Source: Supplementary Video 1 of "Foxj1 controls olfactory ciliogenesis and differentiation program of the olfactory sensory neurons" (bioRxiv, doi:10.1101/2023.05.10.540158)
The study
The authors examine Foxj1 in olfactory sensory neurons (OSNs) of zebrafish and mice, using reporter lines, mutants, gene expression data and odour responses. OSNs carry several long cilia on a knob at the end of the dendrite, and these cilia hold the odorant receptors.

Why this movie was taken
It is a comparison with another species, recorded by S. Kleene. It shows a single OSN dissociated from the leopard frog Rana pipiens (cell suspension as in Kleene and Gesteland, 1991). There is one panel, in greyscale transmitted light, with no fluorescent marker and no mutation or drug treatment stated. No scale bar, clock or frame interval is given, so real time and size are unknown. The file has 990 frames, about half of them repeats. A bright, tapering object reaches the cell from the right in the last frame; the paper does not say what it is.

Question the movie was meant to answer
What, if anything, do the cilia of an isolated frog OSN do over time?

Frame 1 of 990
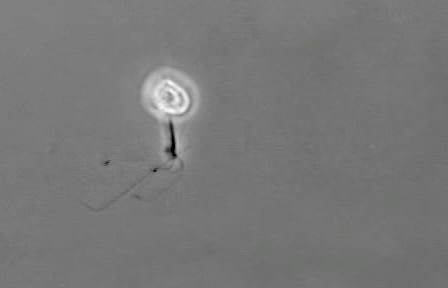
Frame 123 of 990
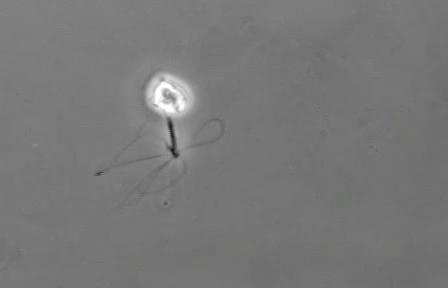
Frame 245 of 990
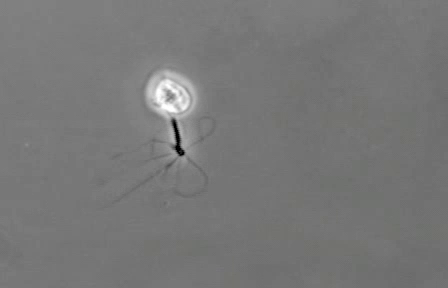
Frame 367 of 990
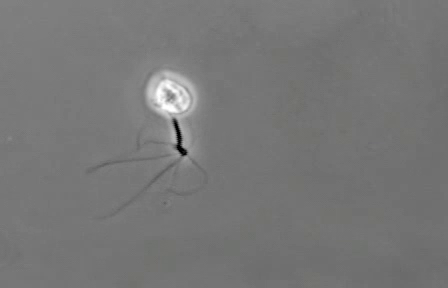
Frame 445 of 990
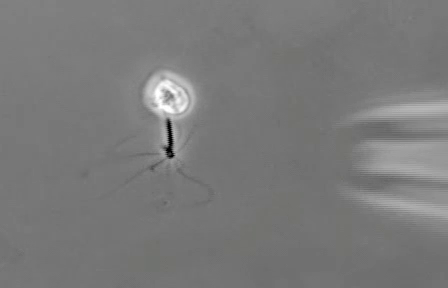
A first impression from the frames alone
Cilia of one isolated frog olfactory neuron beat by themselves in repeating strokes. Seen: the cilium beyond the knob extends and curls about every 40 file frames for some ten cycles. Other cilia repeat too, while the soma hardly moves and no neighbouring cell is present. Known: mammalian olfactory cilia lack dynein arms and are immotile (PMC4588048), while motile cilia have been described in frog olfactory epithelium, chiefly on less mature neurons. Inference: the force comes from a dynein-type motor within each receptor-type cilium. Motility is therefore probably a species or maturity difference, and it matters for what Foxj1, a regulator of motile cilia, does in olfactory neurons of different animals.

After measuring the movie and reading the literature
Isolated frog smell neuron beats its own cilia
In one filmed frog smell neuron, free of any other cell, long cilia beat repeatedly by themselves and not all at the same rate; the paper's video legend and acknowledgements already call this motility and beating.

What could not be tested comes first: this is one cell in the paper's only movie, with no clock, no inhibitor and no marker. The motor, the maturity of the cell and the role of Foxj1 are therefore not shown here.

What is seen is clear. Around the knob of the free cell, before the pipette appears, the cilium beyond the knob swings between roughly 31 and 95 degrees and returns ten times, with a period near 40 file frames. The first reader's description is accurate, with one correction: the soma is almost still, but the dendrite tip rocks by about 6 pixels (SD) in step with that cilium.

Do the cilia act by themselves? A cilium at upper left repeats every 31 frames (12 intervals), shorter than the first one's 42 (9 intervals; p = 0.00005). One vibration or flow could not easily give both, and a debris speck has neither rhythm. Independence is not complete: one of two measures of the upper-left cilium has a weak phase relation with the first (p = 0.02), the other has none. A third cilium is irregular and cannot be told apart from the first in rate.

The movie holds its own control, since the pipette later clamps the knob. My first analysis of that part was centred wrongly; the corrected one finds that the down-left cilium appears seven times at intervals of 24-34 frames while the dendrite moves by about half a pixel (SD). The left cilium returns about every 40-46 frames, but its rhythm is statistically weak, and the upper-right region shows no clear period. So a clear rhythm under clamp holds for one of three sectors. For that cilium, rocking of the knob is not the cause.

Force made within the cilia is thus well supported in this cell; dynein is probable from general knowledge only, and species difference cannot be separated from immaturity.

None of this is news to the authors. The preprint credits 'ciliary beating on the dissociated frog OSN', its legend says the cilia display motility, and the Discussion cites motile amphibian olfactory cilia and already speculates about Foxj1 there. The published article, the nearest paper that I opened, repeats it. Figure 5 gives the contrast: dynein genes low in fish, mouse and human olfactory neurons. The tapering object is probably a patch pipette (inference). Only the measurement of unequal rates and of beating under clamp is left over, in one cell, and the 1965 frog paper could not be opened. I score it low.

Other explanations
1) Stage vibration or oscillating bath flow drives all (under 2%). Against: debris without rhythm, two different rates, differing bends. For: only the weak A-E phase relation.
2) The rocking knob passively drags the cilia (under 5% for A, E/F and the held down-left cilium; plausible for C and D). For: A and knob are locked (PLV 0.86). Against: 6 px of knob motion cannot give a 60-degree sweep at 32 px; E/F runs at about 31; the down-left cilium keeps a 30-frame rhythm with the dendrite SD at 0.6 px or less. The direction 'A rocks the knob' is inferred; the lock alone does not show it.
3) Brownian movement (under 2%). Against: periodicity and stroke size.
4) Pipette touch or suction as cause (under 1% for frames 1-435, when no pipette is in view; it could alter the held-cell beat, untested).
5) A respiratory multiciliated cell rather than an OSN (about 3%). Against: single dendrite, knob, a few very long cilia, named OSN by the source. No marker.
6) Immature OSN (about 35% as a contributor): neither tested nor excluded.
7) Interlace, compression or repeated frames (under 1%): combing and blank last frames exist but do not make sweeping ridges.

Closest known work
PMC10810531 (opened) is the nearest: published version of this paper, same video, same claim of motility. Left over: the periods, their difference and the held-cell measurement, in one cell.
PMC2106642 (Reese 1965, Olfactory cilia in the frog): cited for motile frog olfactory cilia; not in the open collection, so whether it already reports unequal rates is unchecked.
PMC4588048 (opened): mammalian olfactory cilia are 9+2, lack dynein arms, immotile; no frog data.
PMC3012700 (opened): one cilium of an isolated Rana pipiens receptor neuron is drawn into a patch pipette; probably explains the tapering object (inference). No motility passage found.
PMC4845334 (opened), PMC3393724 (opened), PMC11446836 (opened): amphibian or general olfactory cilia; no motility statement found with my terms.
PMC7952648 (abstract only): zebrafish olfactory rods oscillate, but are actin-rich projections.
The claim that motile frog cilia belong chiefly to less mature neurons was not found in the open papers.

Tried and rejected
Shared drive by vibration or flow: rejected. Locked beating of A and B: not shown (PLV 0.38, p = 0.39). Full independence of A and E/F: not claimed, because A-E has a weak phase relation (p = 0.02) although A-F does not (p = 0.18). Fast/slow stroke asymmetry in A: maximal speeds similar (5.8 and -6.4 degrees per file frame). Held-cell analyses in checks and the first part of a check: ring about 20 px off centre (a check also included blank frames), so my earlier label 'left cilium' was wrong; redone in a check, where the periodic cilium is the down-left one. Box-energy measures of the held cell found little periodicity (down-left 0.29, upper 0.07, left -0.10) and are less specific than rings. C and D dropped as separate clocks. Hz conversion refused.

